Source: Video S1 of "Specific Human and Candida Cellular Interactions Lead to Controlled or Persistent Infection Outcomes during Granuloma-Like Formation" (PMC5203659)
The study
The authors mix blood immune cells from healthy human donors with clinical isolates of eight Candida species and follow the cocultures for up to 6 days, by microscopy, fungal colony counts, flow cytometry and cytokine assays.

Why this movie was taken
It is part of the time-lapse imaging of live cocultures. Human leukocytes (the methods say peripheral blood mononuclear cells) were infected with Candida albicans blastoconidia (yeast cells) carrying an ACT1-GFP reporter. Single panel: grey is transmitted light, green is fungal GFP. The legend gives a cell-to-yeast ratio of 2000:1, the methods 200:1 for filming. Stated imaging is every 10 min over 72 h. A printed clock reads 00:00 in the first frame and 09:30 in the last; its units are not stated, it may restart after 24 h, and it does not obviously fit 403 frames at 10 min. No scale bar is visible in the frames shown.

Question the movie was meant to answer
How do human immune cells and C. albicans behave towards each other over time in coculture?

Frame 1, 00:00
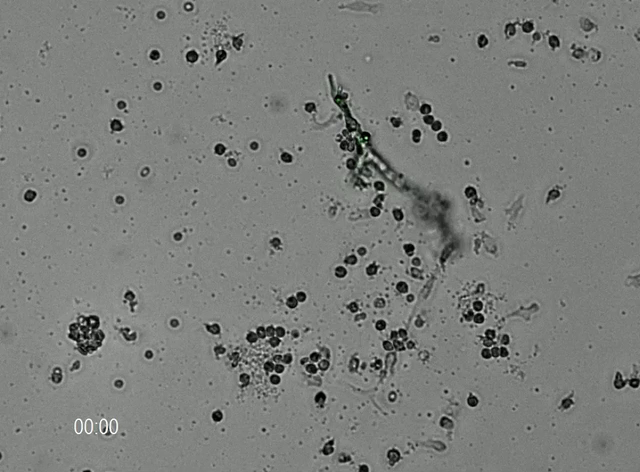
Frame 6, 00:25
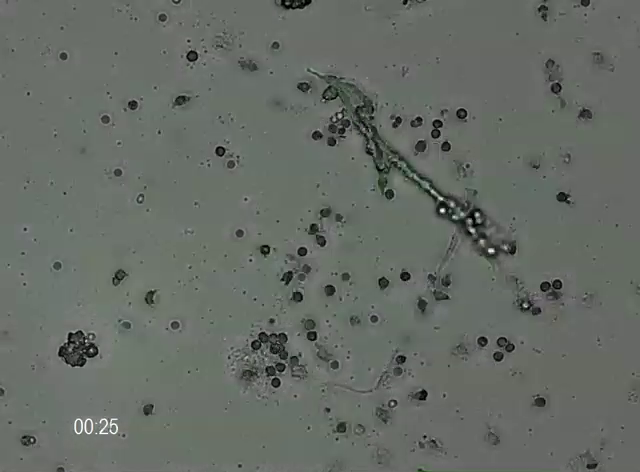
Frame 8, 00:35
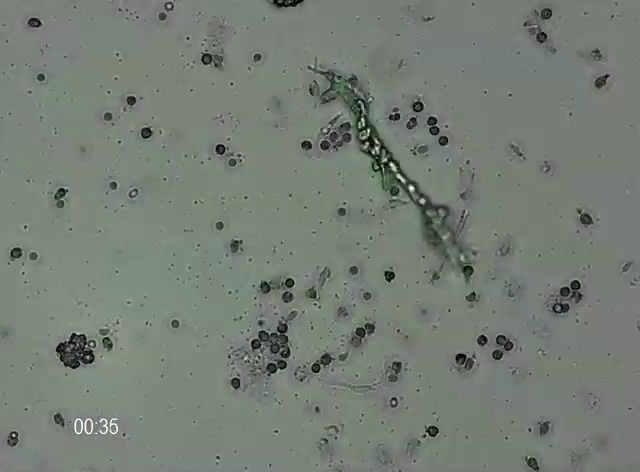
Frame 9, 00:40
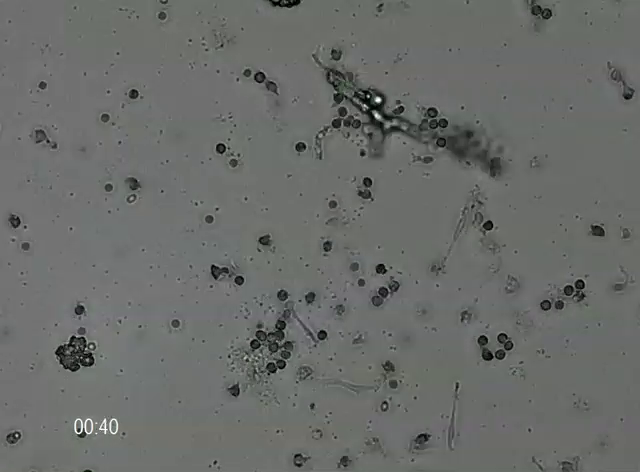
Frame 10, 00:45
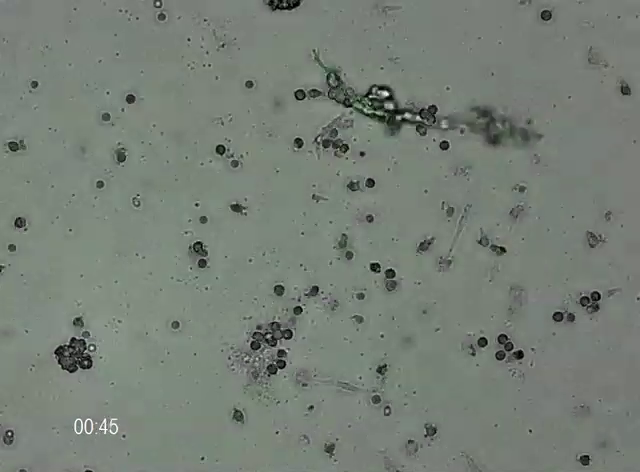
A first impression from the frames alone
Exposed hyphal tips stop extending before leukocytes cover them. The far-end hypha keeps about the same exposed length (about two and a half leukocyte widths) from 00:55 to 01:55, then shortens only as cells advance. The anchored-end hypha also barely lengthens before it is coated. Known: healthy C. albicans hyphae in warm rich medium normally extend visibly within an hour. Both tips slow at opposite ends while still bare, which suggests restraint that does not need contact at the apex: attack on subapical compartments, soluble antimicrobial factors or nutrient/metal withdrawal, or simply poor culture conditions. Tilt could disguise slow growth. This is more specific than containment by wrapping, and testable.

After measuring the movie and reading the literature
One bare fungal tip stalls; the other doesn't
In a coculture of human blood cells and Candida, one of two uncovered fungal tips showed no measurable growth for about an hour and a half of clock time before immune cells covered it, but the other tip seemed to lengthen and there is no cell-free control, so the movies cannot show that immune cells stopped growth from a distance.

What the movies lack comes first. The claim that two bare Candida tips stop growing because of leukocytes elsewhere on the bundle needs a growing phase before the stall, leukocyte-free hyphae under the same conditions, depth information and a viability test. None is available. The far end is out of focus until frame 11 and is already static, with leukocytes behind it, when it sharpens.

What is seen: one of two bare tips does not extend. The far hypha has a bend close behind its apex, a landmark unaffected by drift or by advancing leukocytes. In shuffled crops read before the key was opened, bend-to-tip distance was 10.8 +/- 0.35 px in 16 untouched frames spanning 95 clock minutes, with a very slight negative slope, while all eight hidden inserts of 3-9 px were detected. Blinding was imperfect because inserts look flat. Published drug-free extension of 324-420 nm/min in Spider medium would be about 2 px per frame at the inferred scale and printed clock, so normal growth is excluded; very slow creep is not. My automated slope gave the same answer but failed a simulated slow-growth control, and template registration failed too, so neither is used as evidence.

The anchored tip speaks against the paired claim. It rises to the image's top edge by frames 24-28, and its projected tip-to-elbow length increases by about 0.5 px per frame over frames 11-28. Including the defocused frames 29-31 makes that slope indistinguishable from zero. Slow growth is likely; tilt is not excluded.

In the companion movie one hypha with one to three attached cells also keeps its length for about an hour, within about 5 px. This favours culture age, illumination or another general condition at least as much as immune restraint, though it is not a cell-free control. A soluble factor is untested.

The source paper prints frames of this movie in Fig. 2B and uses it to show aggregates around filaments; it measures no tip extension. Figs 1, 3 and 4 show infiltrates, fungal burden and histology. The nearest opened work shows neutrophil swarms restricting hyphae against proper controls; macrophage folding also attenuates growth. What remains new is a single static uncovered tip.

Verdict: one static tip, one probably lengthening, cause untested. Imaging leukocyte-free hyphae in the same medium and light, in 3D, would decide it.

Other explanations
Shares are judgements and overlap. (1) Culture limits, light damage or mechanical damage: about 40%. For: large aged hyphae, repeated excitation, a static hypha with few cells in sm3. Against: probable growth of the other tip. (2) Leukocyte restraint by subapical contact: about 10%. For: cells sit roughly 25-30 px behind the far tip; neutrophils are known to restrict hyphae. Against: onset unseen, no control, and the anchored hypha also has subapical cells yet seems to lengthen. (3) Soluble factors or nutrient/metal withdrawal: about 8%. For: would cover sm3. Against: should affect both tips in one field; nothing measured. (4) Tilt hiding growth at the far tip: about 10%. For: no z-data, and a small apparent shortening. Against: rotation would have to cancel growth closely over 16 frames. At the anchored tip, tilt is a serious confounder in both directions. (5) For the anchored tip, edge cropping and defocus made it seem static to the first reader: about 70%.

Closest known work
Nearest: PMC12256248 (opened, passages). Human neutrophil swarms restrict C. albicans hyphal growth against hyphae alone, needing MPO, SYK and CD18. Same: blood leukocytes on hyphae, reduced growth. Different: area and endpoint measures with controls, no individual bare tips in passages read. 
PMC8053999 (opened, passages): macrophage folding damages hyphae and attenuates growth; rates for internalised versus external hyphae. Different: engulfed hyphae. 
PMC7643834 (opened, passages): 324-420 nm/min at 35-37.5 C in Spider medium, the growth benchmark; different medium. 
Abstracts or openings only: PMC2763347 (NET calprotectin); PMC12069525 and PMC5519613 (subapical cells and tip growth in other fungi). 
Left as new: only one uncovered tip static beside leukocytes, cause unknown. No paper on arrest of a bare apex by subapical leukocyte contact was found in five searches.

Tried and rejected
Green-threshold length depended on exposure. Tracing from the tip lost the hypha. Automated bend-to-tip slope failed a simulated slow-growth control. Template registration of the bend was ambiguous and failed its control. Replaced by shuffled hand reading with hidden inserts. Top-right registration window unreliable early. Mid-field needles are not identifiable as hyphae. A late filament at top right swings in, not evidence of growth. A bare tip at left in sm3 is tilted and recoated.

